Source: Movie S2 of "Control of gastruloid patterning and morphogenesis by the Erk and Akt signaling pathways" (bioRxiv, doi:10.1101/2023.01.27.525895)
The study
The authors grow gastruloids, 3D aggregates each started from 200 mouse embryonic stem cells, over five days, with a Wnt agonist (CHIR99021) on days 2-3. They ask what the Erk and Akt signalling pathways do in gastruloid growth and shape along the anterior-posterior axis.

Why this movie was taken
It is part of the basic description of tissue movement late in day 5, without pathway inhibitor, and serves as the control for a MEK-inhibitor movie filmed at the same time. Live gastruloids (E14TG2a line with a Brachyury-GFP reporter; GFP is not shown) were embedded in 50% Matrigel / 50% N2B27 at 106 h after seeding and filmed from 107 to 120 h. Greyscale differential interference contrast (DIC), 20x air objective, no fluorescent marker, one image every 2 min. The printed clock runs 00:00 to 12:58 (h:min). Three panels side by side, apparently three separate gastruloids (the legend does not describe the layout). Posterior is towards the bottom. Scale bar 100 µm.

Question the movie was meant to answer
How do the shape and position of the posterior end, and the tissue within it, behave over this period?

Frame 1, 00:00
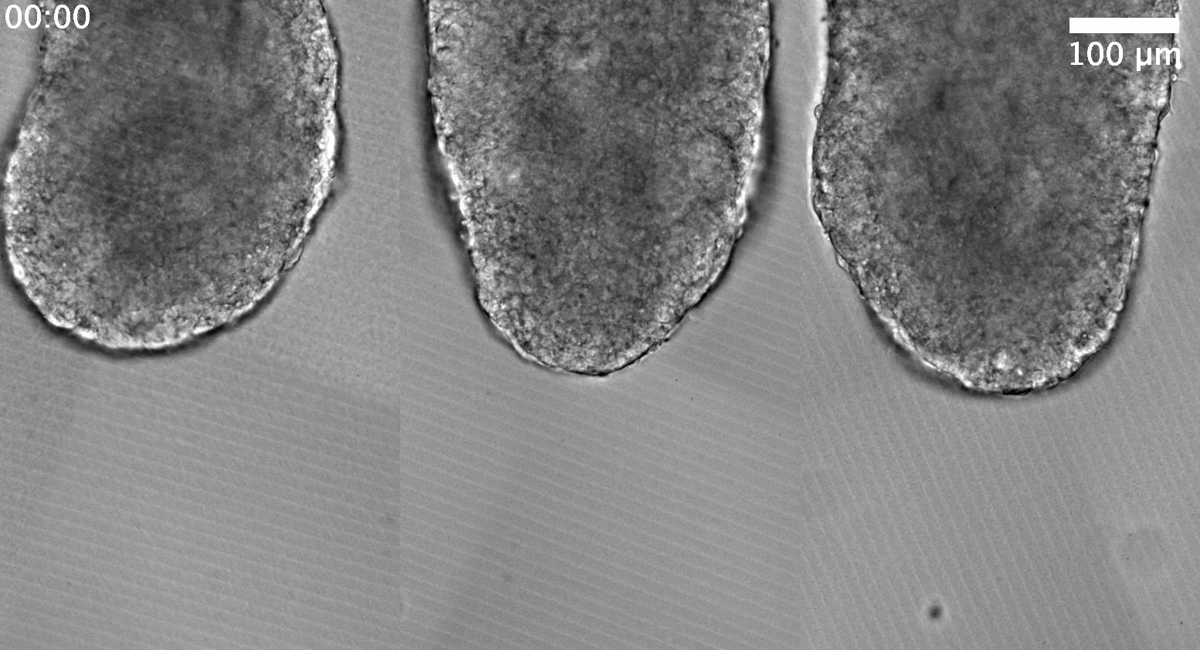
Each of these three mouse gastruloids has already broken its spherical symmetry and built an anterior-posterior axis by 107 h. The posterior end in view is a solid, rounded mass roughly 300 µm across, with the rest of the body running out of frame anteriorly. In gastruloids generally, the Wnt pulse helps establish a Brachyury-expressing, tailbud-like posterior pole, where Wnt and FGF signals maintain progenitors, including neuromesodermal ones. Their progeny form presomitic mesoderm and neural tissue further anterior. Erk, acting downstream of FGF receptors, is a candidate driver of growth and cell motility here, while Akt is usually tied to growth and survival. Elongation could come from proliferation, from cell rearrangement or from directed migration, and the Matrigel adds a soft matrix that may support or resist the advancing tip.

With MEK left active, this movie sets the baseline for how far the tip advances and how the tissue moves. At the start the outer cells form a coherent, fairly smooth margin with few loose cells. The middle gastruloid tapers most, whereas the left one is blunter, so they probably begin with different geometries. Cell texture is resolved near the edge, but the thick core is too opaque to show internal organisation, and neither identity nor motion can be read yet.

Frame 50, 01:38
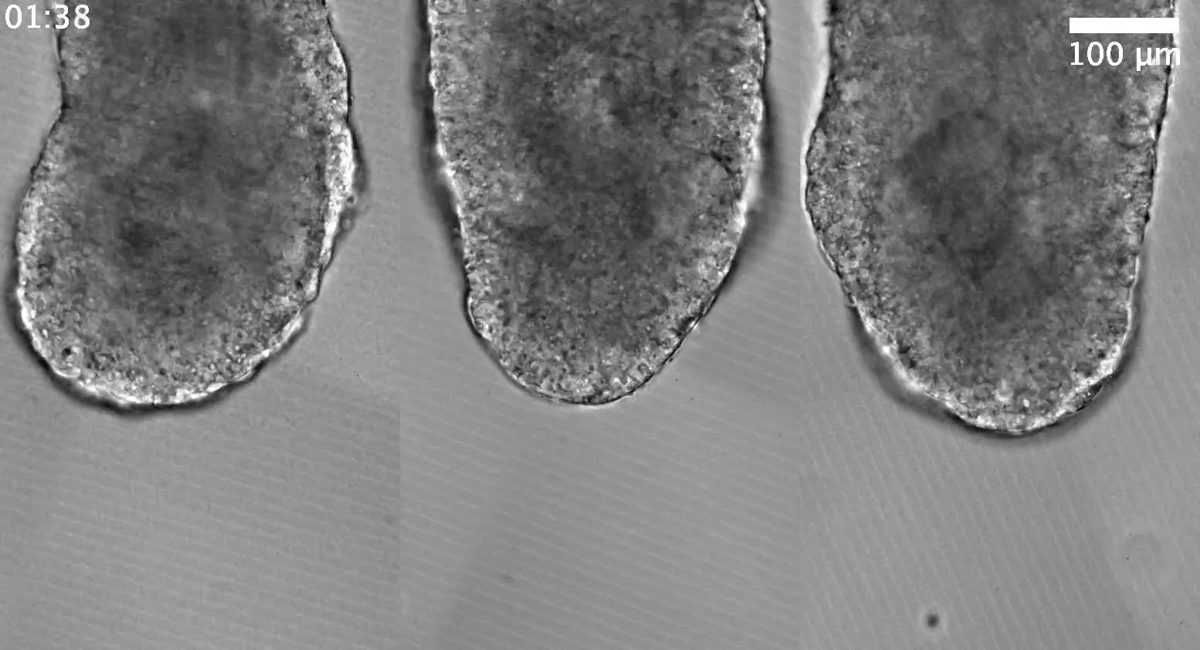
All three posterior ends are advancing into the gel while tissue streams through their cores: the tips move roughly 50 µm (left), 27 µm (middle) and 37 µm (right) in 98 minutes. A speck in the gel ahead of the right gastruloid shifts only about 7 µm, so stage drift cannot explain most of this.

The tissue does not move as one block. About 90-150 µm behind the tips, core texture flows posteriorly at roughly 28, 23 and 21 µm/h (left, middle, right), near or above tip speed, whereas tissue along the flanks makes only about 19, 7 and 8 µm/h. Further anterior (about 270 µm back) the core moves at only about 14 µm/h. The core therefore slides past its flanks and stretches along the axis as it nears the tip. Rearrangement, directed migration, growth or out-of-plane inflow could each supply this stream. The faster left flanks fit that whole end being pushed along, as its flank indentation also shifts posteriorly.

Cell texture changes quickly, consistent with motile mesenchyme-like cells, though single paths cannot be followed.

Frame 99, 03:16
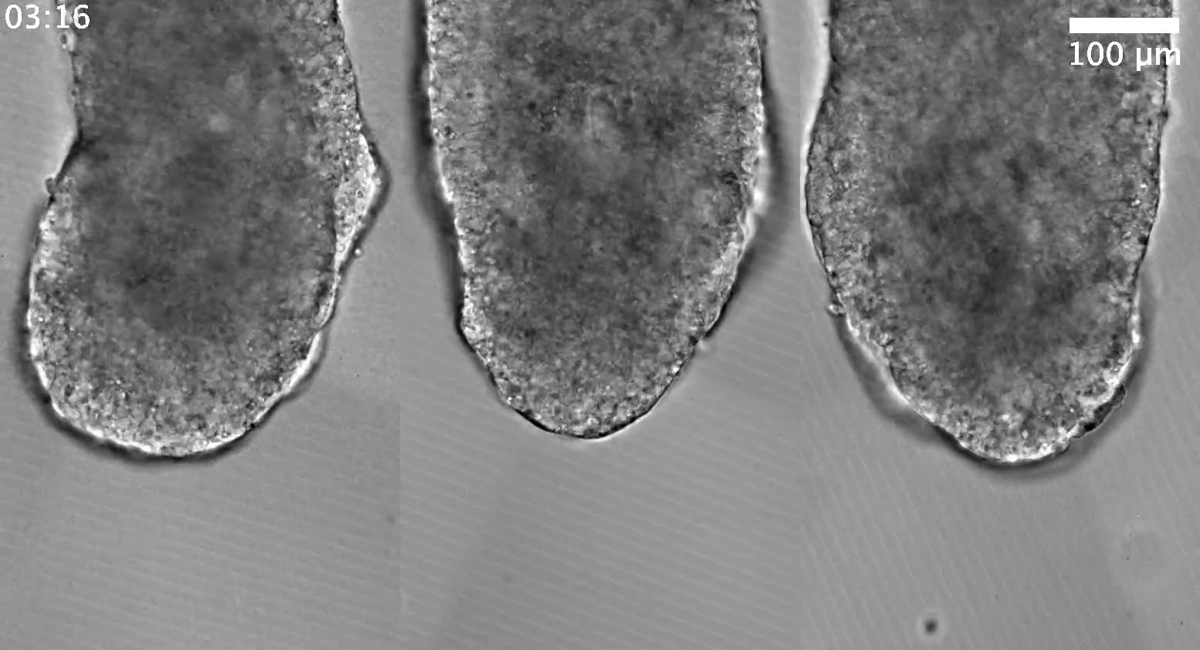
All three posterior ends keep elongating, again with the core leading and the flanks lagging. The tips gain roughly 44 µm (left), 31 µm (middle) and 27 µm (right). Behind them the core flows at about 26, 21 and 19 µm/h, against about 17, 8 and 8 µm/h along the flanks, so core tissue keeps arriving at the tip while surface tissue is left behind. A comparable pattern is known in zebrafish, where medial tissue moves posteriorly to feed the progenitor zone before joining stiffer presomitic mesoderm (PMC8060277); whether it has the same cause here is a guess.

In the left gastruloid the flank indentation moves posteriorly only about 25 µm, so the surface between it and the tip has itself lengthened. Pushing from further anterior therefore explains only part of the advance.

On the opposite flank of that gastruloid, a thin surface swelling grows into a pointed lobe of loosely packed cells. It could be cells squeezed outward or locally migrating cells. On the shoulder of the right tip, a flattened patch of surface cells lifts slightly from the margin. The tips stay coherent.

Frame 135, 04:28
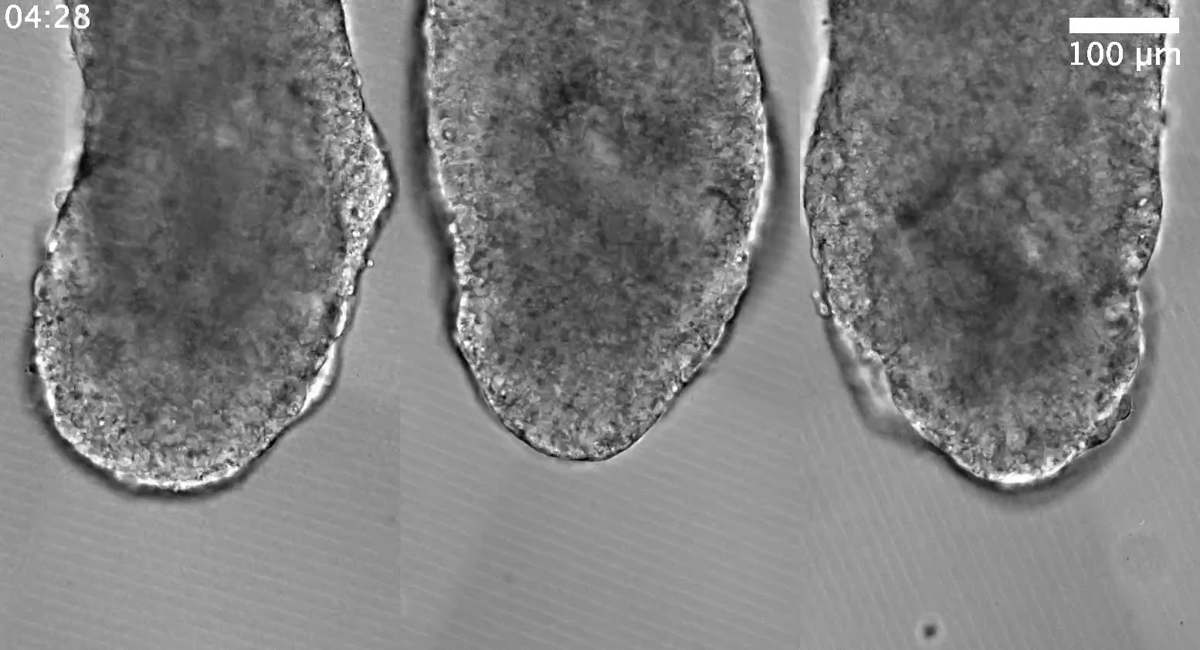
Elongation continues, so these gastruloids are sustaining a slow, continuous extension. In 72 minutes the tips gain roughly 29 µm (left), 21 µm (middle) and 23 µm (right). Core tissue behind them still flows at about 24, 18 and 19 µm/h and the flanks at about 14, 10 and 8 µm/h, so the shear between core and flank persists.

In the left gastruloid, a rounded cell attached to the flank moves only about 12 µm posteriorly, so the surface between it and the tip has stretched by almost 20 µm. This supports lengthening within the posterior end itself, although an attached cell could also lag because the gel holds it. The end also narrows a little and its tip becomes more curved, so axial lengthening here goes with slight tapering.

The lobe on the opposite flank remains attached and fills with more cells; its outward shift partly reflects the whole end moving sideways. On the right gastruloid, a thin loose fringe separates from one flank, while the surface patch on the opposite shoulder rounds into two small bulges. The tip beyond stays compact. Division and directed migration still cannot be separated.

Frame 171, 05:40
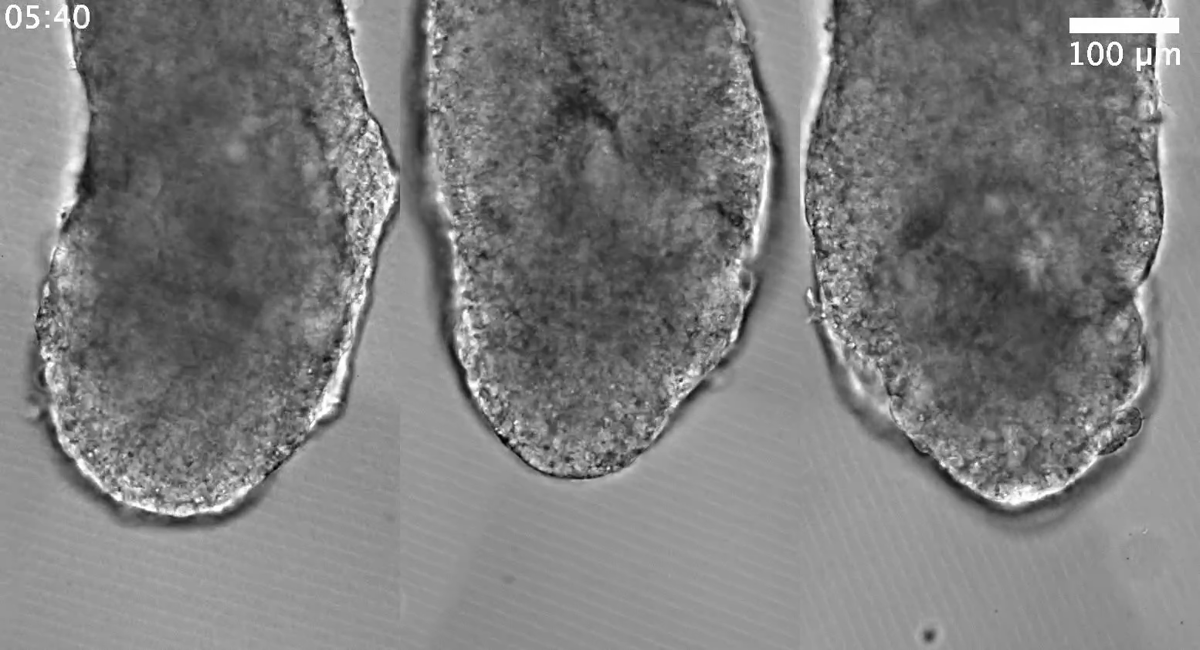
All three posterior ends keep extending, gaining roughly 26 µm (left), 16 µm (middle) and 20 µm (right) in 72 minutes. The left tip has eased from about 31 to 22 µm/h since the start, and its core has slowed with it to about 22 µm/h. A weaker push from its anterior body, falling motility or rising gel resistance could explain this.

The advancing tissue deforms the gel. A particle ahead of the right tip moves posteriorly about 4 µm, while one beside that tip moves about 8 µm and also sideways, away from the gastruloid. Uniform stage drift would move both alike, so at least part of their motion is probably matrix being pushed aside.

The right gastruloid's flank notch deepens but moves only several µm posteriorly, so tissue beyond it has lengthened while the tip becomes more pointed. The bulging cells on that shoulder also lag. In the left gastruloid, the lobe stays at nearly the same axial level as the tip advances. These landmarks agree with flank tissue trailing a faster core.

Inside the middle gastruloid, a dark patch sharpens into a persistent arched line, possibly a fold or the edge of a cavity; its identity is unknown.

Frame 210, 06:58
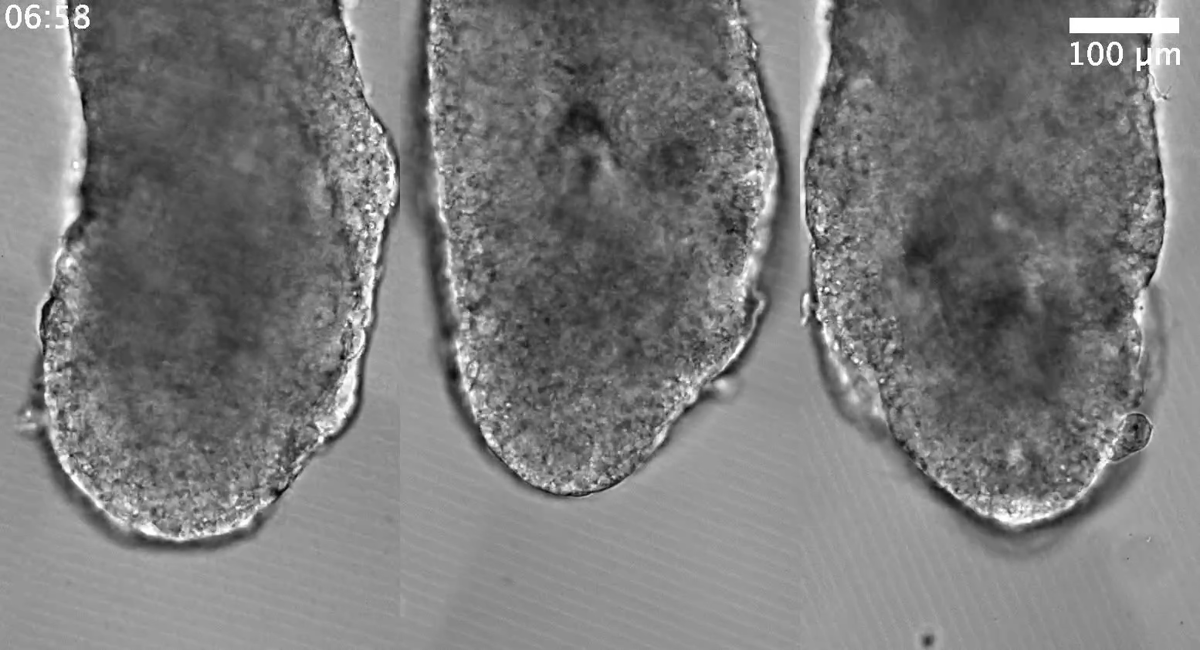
All three posterior ends keep elongating, but more slowly: in 78 minutes the tips gain roughly 21 µm (left), 17 µm (middle) and 17 µm (right), or about 12-16 µm/h, so the easing first seen on the left is now shared. The core streams slow too, to about 18, 14 and 17 µm/h, while the flanks creep at only 7-8 µm/h. Because tip and core slow together, less tissue is reaching the tip, whether from rising gel resistance, dwindling progenitor supply or weaker motility. Both tips and flanks remain coherent, with no sign of collapse.

In the right gastruloid the tip becomes slightly blunter, so its earlier sharpening was temporary. The lifted surface patch on its shoulder rounds up into a body about 35 µm across that stays attached. It is too large for a typical single cell, so it is probably a cluster of surface cells; it now sits further behind the tip because the tip has outrun it.

The left lobe becomes smoother and rounder at an almost unchanged axial level. Inside the middle gastruloid, a small dark spot appears just posterior to the arch, beside a paler strip, and a second diffuse dark patch lies to one side. A fold or a small cavity could produce either.

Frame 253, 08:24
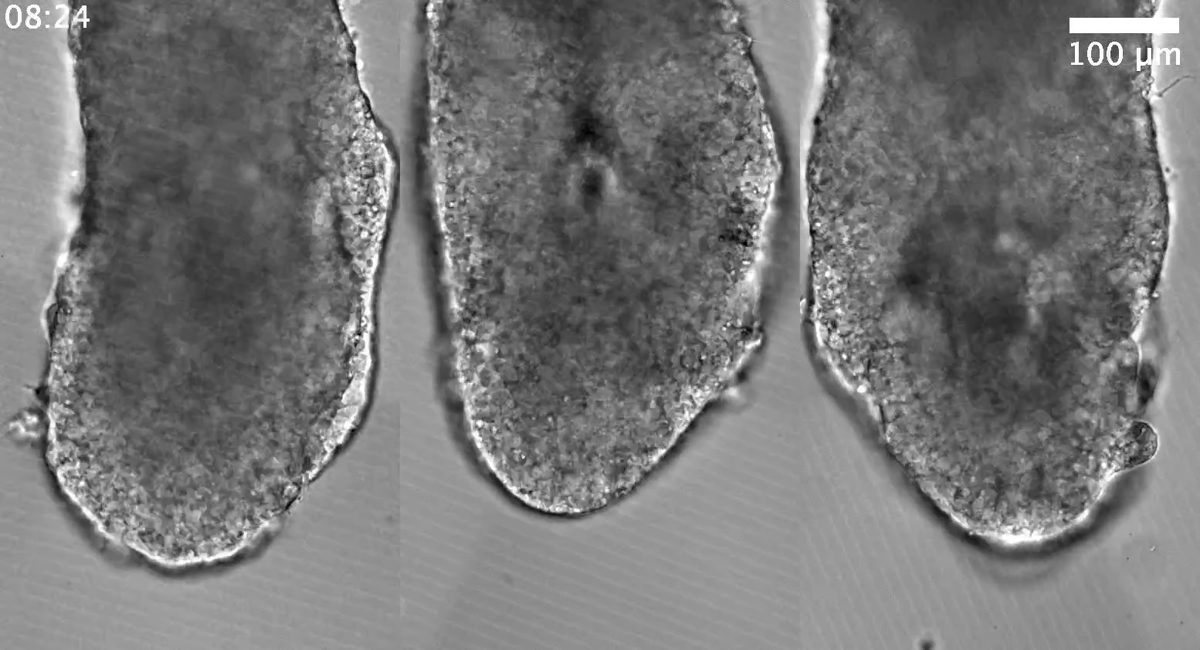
All three posterior ends keep extending, and the slowing has levelled off: in 86 minutes the tips gain roughly 24 µm (left), 18 µm (middle) and 19 µm (right), or about 12-18 µm/h. The core behind them still flows at about 15-18 µm/h, roughly at tip speed, while flank tissue makes only 5-9 µm/h.

In the middle gastruloid, a pale rim closes around the dark spot just beyond the arch, as a small lumen or fold would, while the neighbouring patch fades and so was probably not a stable cavity. The spot, about 300 µm behind the tip, moves some 12 µm against 18 µm for the tip, so the tissue between them lengthens slightly.

On the left flank, attached cells barely move posteriorly while the tip passes beyond them, and one sends a thin pointed process into the gel. Beside the anterior flank of the right gastruloid, a thin process lengthens outward in the same way. These cells are therefore probably alive and gripping or invading the matrix, rather than simply shed. On the right gastruloid, the rounded body enlarges outward, and a second dark swelling appears beside it beneath a thin surface layer; extrusion or fluid accumulation is plausible there. The tip remains compact.

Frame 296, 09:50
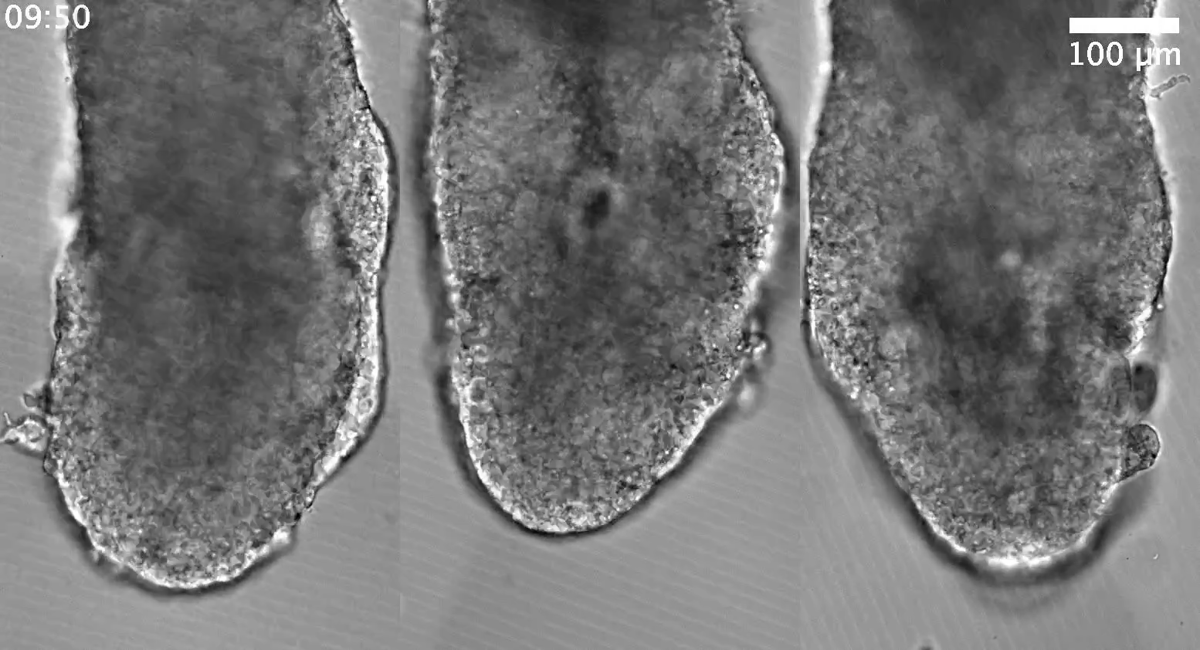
All three posterior ends keep extending: in 86 minutes the tips gain roughly 17 µm (left), 16 µm (middle) and 20 µm (right), so the earlier slowing has not progressed to arrest. The core still flows at about 15-17 µm/h in all three, and the flanks at 4-9 µm/h.

In the middle gastruloid, the dark spot with a pale rim persists and moves posteriorly about as far as the tip, so little net lengthening occurs between them. Over this interval the tissue from spot to tip is carried forward as a unit along the core, supplied from further anterior, unless the spot is a cavity that is itself being remodelled. The arch anterior to it blurs into a diffuse streak.

On the left flank, the attached cells now send several spiky processes outward into the gel and their cluster spreads, which favours living cells migrating or anchoring in Matrigel. Beside the anterior right flank, the thin process thickens into an elongated, cell-like body pointing away from the tissue. On the posterior right flank, the two attached bodies move only about 6 µm, so the tip outruns them, perhaps because the gel holds them. The more posterior one has cell-like granular texture, favouring a cell cluster; its darker, smoother neighbour could be fluid-filled or dying tissue.

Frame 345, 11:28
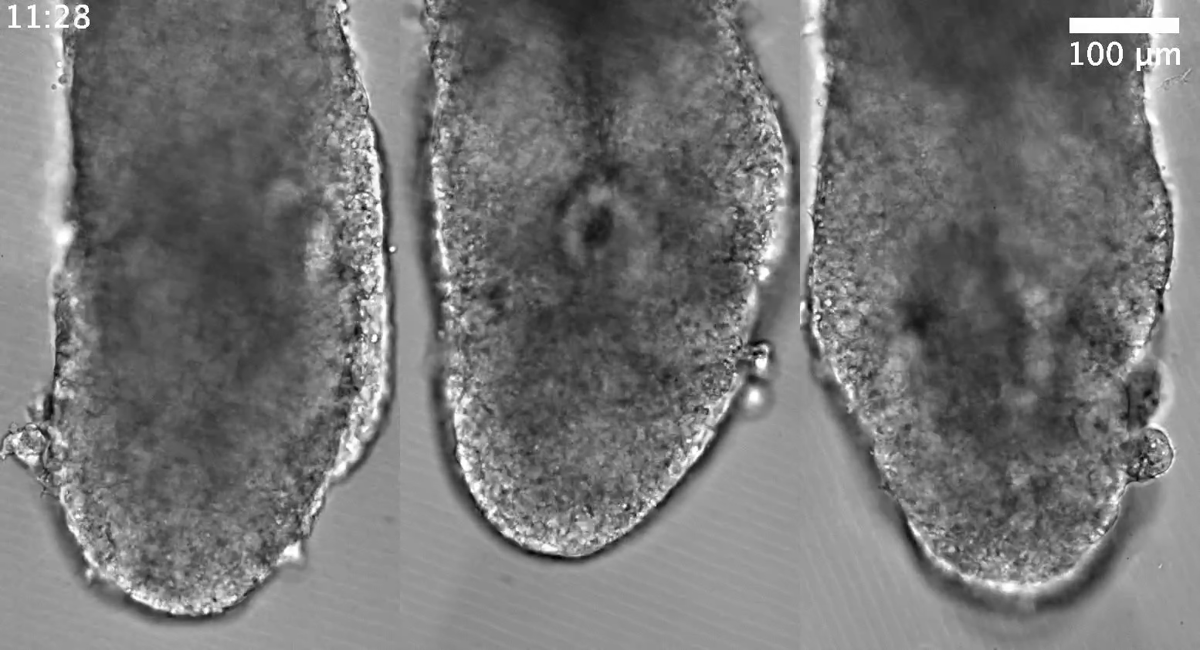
All three posterior ends sustain their slow extension, gaining roughly 24 µm (left), 22 µm (middle) and 24 µm (right) in 98 minutes. At about 14-17 µm/h the tips show no further decline, and the cores keep flowing at about 13-17 µm/h past flanks that make only 6-9 µm/h.

In the middle gastruloid, the dark spot's pale rim widens into a clearer oval ring, elongated along the axis. This favours a small lumen with an organised wall, perhaps epithelial, although DIC cannot establish its lineage. The ring moves about 16 µm, so tissue beyond it lengthens modestly while most of the advance comes from further anterior. A dark arch reappears over the ring's anterior side towards the end.

In the right gastruloid, a dark internal patch moves nearly as far as the tip, whereas the bodies attached to the flank lag. The core therefore advances past them, as expected if the gel holds them. The darker body becomes mottled, making a simple fluid-filled swelling less likely. Beside the anterior flank, the elongated body comes away from the margin, consistent with a cell leaving the tissue. On the left, the spiky cluster fills out with granular cells and the lobe on the opposite flank flattens.

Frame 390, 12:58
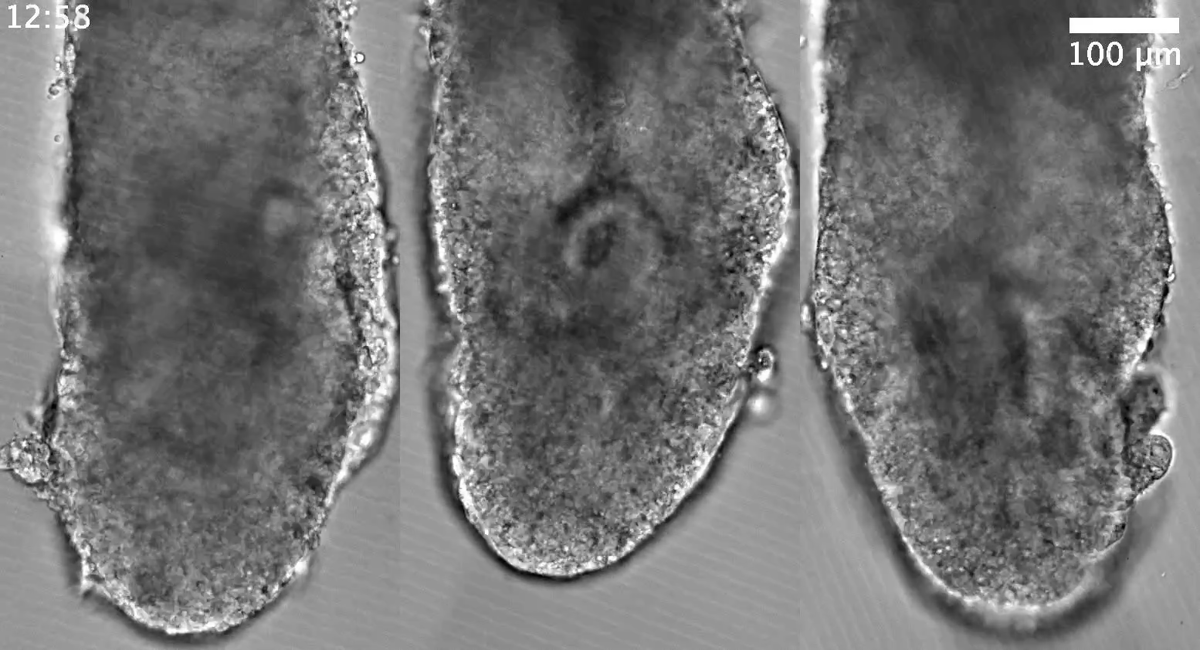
The three posterior ends are still extending at the close: over 90 minutes the tips gain roughly 20 µm (left), 17 µm (middle) and about 10-20 µm (right), where the tip blurs as it leaves the focal plane. At about 11-14 µm/h for the two clear tips, this is no slower than earlier in the second half. Across 13 hours the tips advance roughly 185-260 µm and remain compact, so with MEK active the posterior tissue sustains directional extension after its early deceleration. The core still flows at about 14-16 µm/h and the flanks at 8-10 µm/h, so the contrast is weaker than at the start in the middle and right gastruloids.

In the middle gastruloid, the ringed spot moves only about 5-13 µm, less than the tip, so tissue beyond it lengthens again. The dark arch anterior to the ring spreads to both sides and bounds the ring more completely, perhaps as the outer boundary of a lumen wall or a fold.

In the right core, dark and pale bands become more axially aligned, as a tissue drawn out by axial flow might. The flank bodies lag behind the tip, and the left cluster grows to nearly 50 µm across. Proliferation and migration remain unseparated.

